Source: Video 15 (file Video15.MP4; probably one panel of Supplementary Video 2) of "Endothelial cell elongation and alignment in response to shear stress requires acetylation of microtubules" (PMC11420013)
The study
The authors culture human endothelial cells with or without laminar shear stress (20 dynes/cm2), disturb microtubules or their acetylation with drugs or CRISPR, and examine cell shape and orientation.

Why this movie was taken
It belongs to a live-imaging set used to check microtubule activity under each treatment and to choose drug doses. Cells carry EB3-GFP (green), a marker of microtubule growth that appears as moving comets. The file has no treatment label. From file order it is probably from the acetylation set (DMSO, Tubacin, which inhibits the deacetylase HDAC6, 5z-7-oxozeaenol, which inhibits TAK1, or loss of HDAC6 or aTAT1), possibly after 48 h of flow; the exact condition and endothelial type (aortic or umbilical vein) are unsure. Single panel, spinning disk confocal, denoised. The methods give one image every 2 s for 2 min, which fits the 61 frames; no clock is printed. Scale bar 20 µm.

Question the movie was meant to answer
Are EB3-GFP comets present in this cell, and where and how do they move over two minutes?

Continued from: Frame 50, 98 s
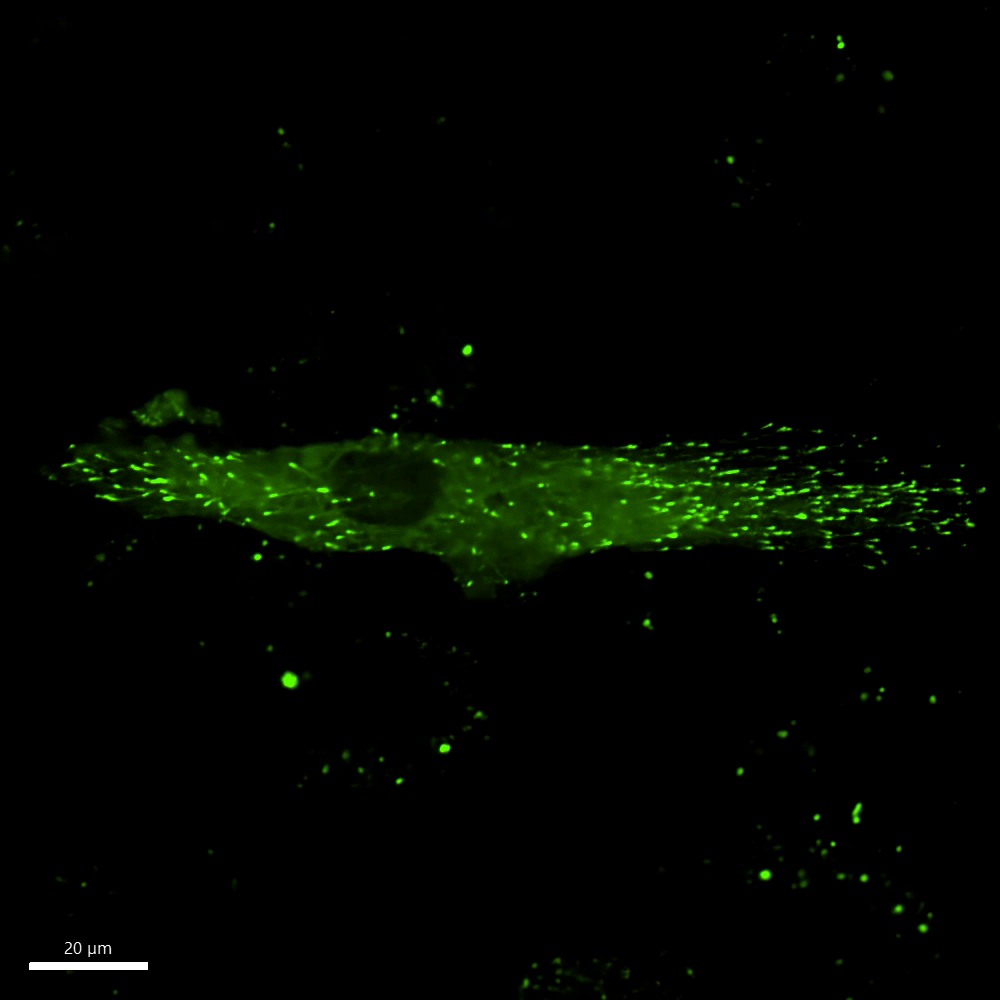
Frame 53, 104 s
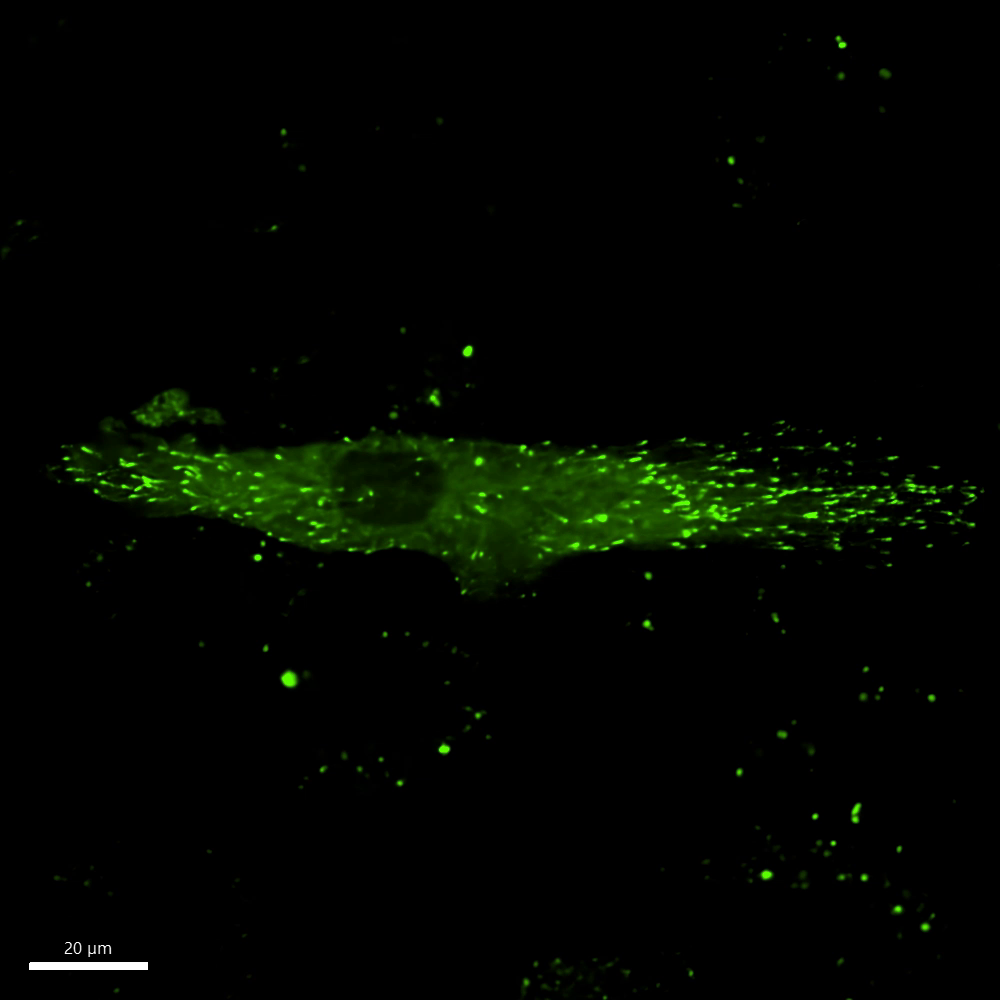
Microtubules in the long arm continue to grow outward. On the margin opposite the bulge, comets that can be followed advance about 1.5 to 2.3 µm in six seconds, roughly 0.25 to 0.4 µm/s. The foremost oblique one takes the shortest steps and weakens, and a pair on the bulge-side margin also dims, fitting loss of EB3 caps near the edge. Comets at the extreme tip gain little, so the boundary still holds.

Where the long arm begins, two comets appear to converge into one bright clump while moving about 2.5 µm outward. These are probably plus ends coming onto neighbouring tracks, though overlap in projection would look the same.

At the short tip, the bright comets have given way to smaller, scattered ones, with others close behind, repeating the cycle of arrival and loss. In the bulge, another plus end grows to the corner on the short-arm side and dims there, so both corners of the bulge are probed.

Fine streaks beside the nucleus return with its outline still clear, which again fits weak EB3 on older lattice. The round spot there remains fixed.

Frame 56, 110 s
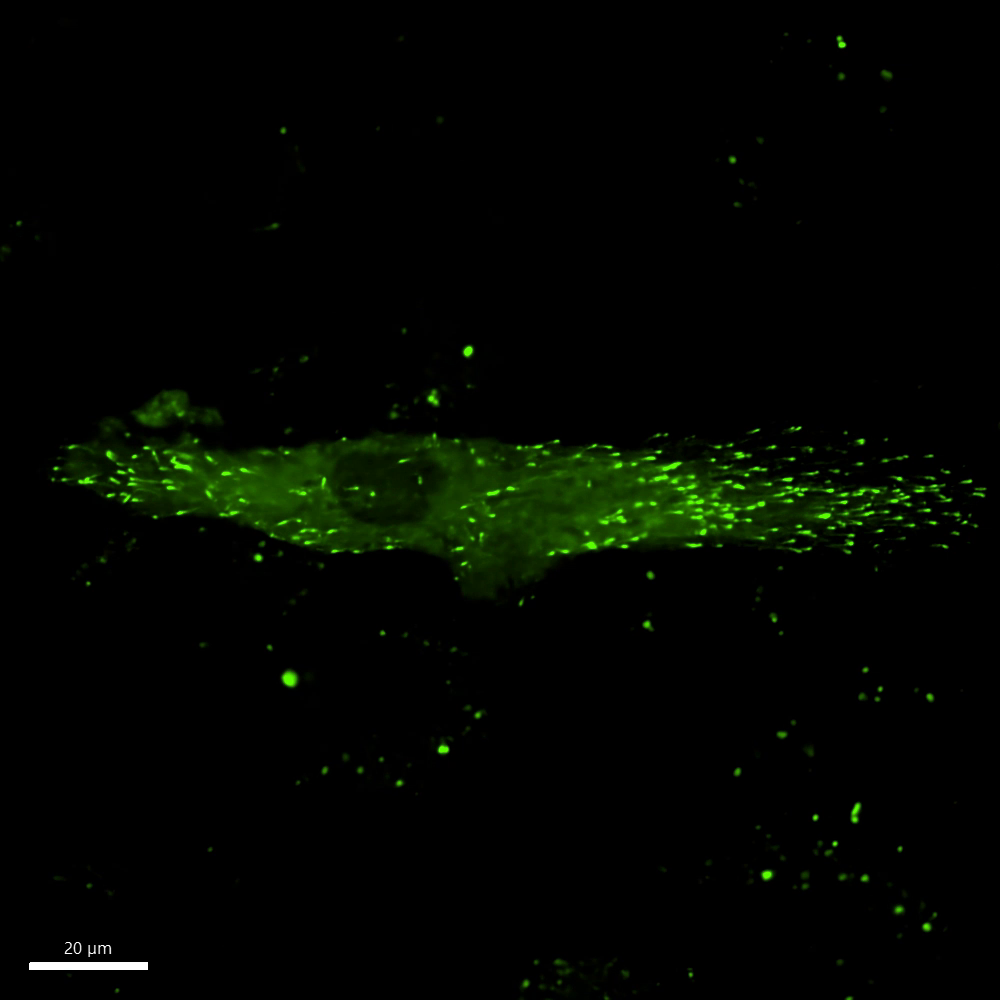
The microtubules in both arms are still growing outward, and growth now also reaches past the bulge's visible edge. One of the two spots that had stood still just beyond the haze brightens, lengthens into a comet shape and advances about 1.5 µm outward, near 0.25 µm/s. It is therefore probably a paused plus end that has resumed growth in a thin margin, although a new end arriving at the same place would look alike. Most of the other EB3 dots around the bulge disappear, fitting brief probing, although a focus shift could contribute.

In the long arm, a comet on the margin opposite the bulge advances about 2 µm in six seconds, within the earlier range, while one ahead of it nearly stalls. At the extreme tip, bright comets gain somewhat less.

The clump at the start of the long arm spreads into several comets, so those plus ends probably shared neighbouring tracks only briefly. At the short tip, new comets again line the rounded edge, another round of arrivals without clear extension of the cell.

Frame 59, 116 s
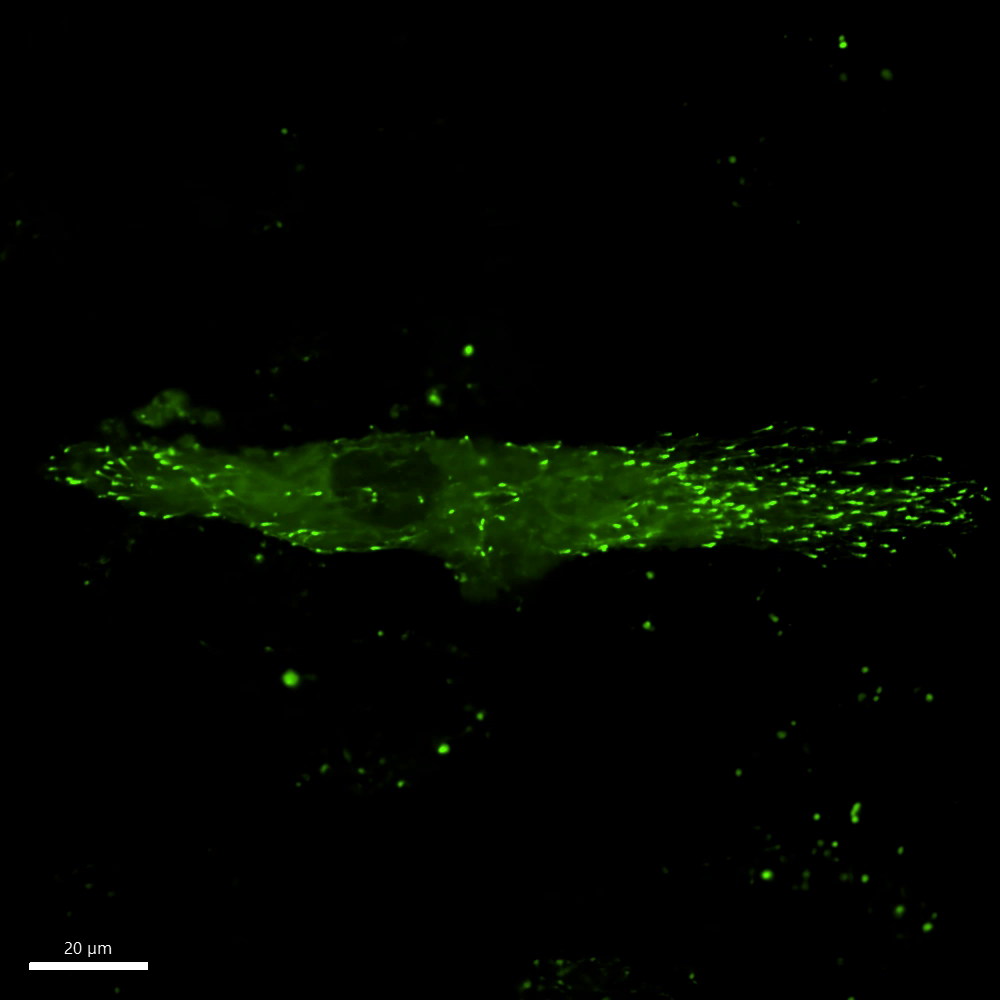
Microtubules in the long arm keep growing outward almost two minutes into the recording, so growth has been sustained throughout. On the margin opposite the bulge, two neighbouring comets each advance about 2 µm in six seconds, near 0.35 µm/s. On the opposite margin, close to the tip, another plus end turns obliquely toward the lateral edge, covers nearly 2 µm, then slows and dims. This fits gradual loss of its EB3 cap near the cortex, although a slight change of focus could add to the dimming. Comets at the extreme tip still gain little.

The plus end beyond the bulge gains another 1 µm or so, then stops and fades, which fits a brief visit to a thin margin. Several EB3 spots now line up between the nuclear side and the bulge, probably successive plus ends on a shared track into it, though their direction is not yet clear.

At the short tip, comets again curve along the rounded margin, with more just behind them.

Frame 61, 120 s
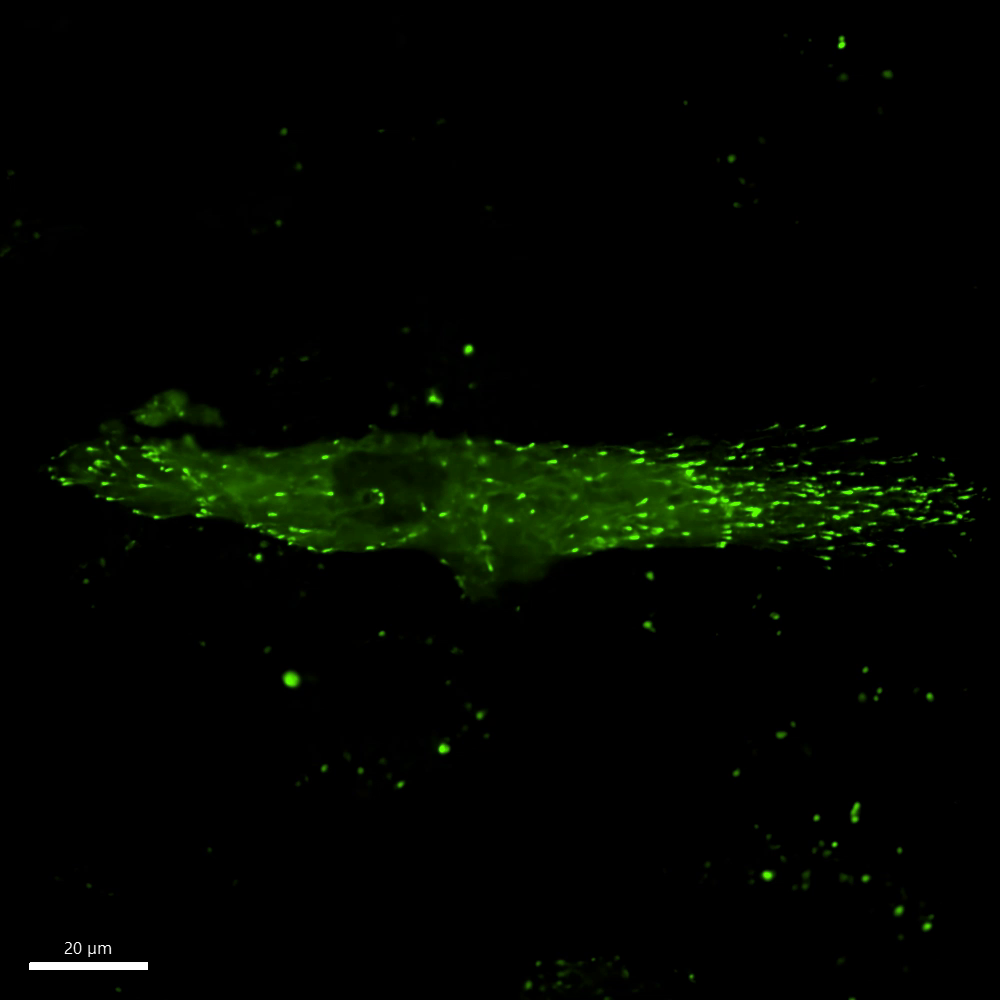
The bulge is now clearly receiving growing microtubules: the leading plus end in the row between nucleus and bulge advances about 2 µm toward the bulge's end, with others still lined up behind it. That supports a shared track and settles the direction left open before.

In the long arm, growth continues to the last frame. Three comets on the margin opposite the bulge advance about 1.2 to 1.8 µm in four seconds, or 0.3 to 0.45 µm/s, while one ahead of them barely moves and dims. Where the cytoplasmic haze fades, several plus ends advance almost abreast, so this line is not a stalling point like the tip, where the outermost bright comets have faded again. The short tip keeps its edge-following comets.

Over two minutes, growth was sustained in both arms without visible cell extension. Microtubules thus keep polymerising after HDAC6 inhibition under flow, but one cell cannot exclude a modest effect on growth.

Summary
This endothelial cell keeps a microtubule array growing outward from the region around its nucleus. EB3-GFP marks only growing plus ends, so stable microtubules and acetylation stay unseen. The same cell is labelled Tubacin under flow in the authors' panel movie, so HDAC6 should be inhibited, after 48 h of laminar shear. At 0 s, comets already fill the long arm, mostly parallel to its axis, and are scattered through the short arm and side bulge. From 10 s to 120 s, long-arm comets advance at a steady median near 0.35 µm/s, and nearly all run outward. Short-arm comets run toward the short tip at a similar speed. Over or under the nucleus about two thirds head for the short arm, and between nucleus and long arm about two thirds head for the long arm, so the arrays diverge near the nucleus's long-arm side. At both ends comets slow, dim or disappear, then new ones arrive, as at the long tip at 80 to 92 s and the short tip at 92 to 104 s. Loss of EB3 caps at the cortex probably explains this. In myoblasts, most microtubules reaching the cortex also stop growing at once (PMC1971230). Along the bulge, many comets follow its flank into the long arm, others probe its edge from about 72 s, and by 120 s a row heads into it.

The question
The movie clearly answers whether comets are present and where: they are abundant throughout, in both arms, along the edges, over or under the nucleus and in the bulge (0, 28, 64, 92 and 120 s). Their movement is answered well for both arms: outward, at about 0.3 to 0.4 µm/s, slowing to about 0.2 µm/s near the long tip. Directions are mixed around the nucleus, and some spots there never move. Whether Tubacin changed growth is not answered. In the authors' other movies, one control cell under flow had a median near 0.25 µm/s and a static control field near 0.37 µm/s, so this cell is not slow, but one movie per condition cannot separate drug from cell-to-cell variation.

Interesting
1. Plus ends slow at different times near the lateral edge and both tips; the outermost comets at the long tip creep at under 0.1 µm/s (20 to 38 and 42 to 56 s). Contact with the cortex could limit growth and trigger catastrophe. The slowing is fairly certain, its cause is not. CLASPs suppress catastrophes, including those induced by physical barriers (PMC6035287), so tracking comets against a membrane label, with and without CLASP, would test it.

2. The bulge is served by repeated routes: a flank path (16 to 94 s), probing of its end and corners (72 to 116 s), then a row entering it (116 to 120 s). One end beyond its visible edge seems to pause at 92 to 104 s, then grow again. Successive ends may follow existing microtubules or come from one source. Confidence is moderate for repetition and low for mechanism. Imaging EB3 with labelled tubulin and a centrosome or Golgi marker would separate these.

3. At the short tip, both the outermost EB3 signal and the faint cytoplasmic edge lie about 2 µm nearer the nucleus at 120 s than at the start, while the long tip shows no comparable loss. This could be slight retraction of a trailing end, or thinning out of the focal plane. Confidence is low to moderate, since no membrane is marked. Longer imaging with a membrane marker and known flow direction would decide.

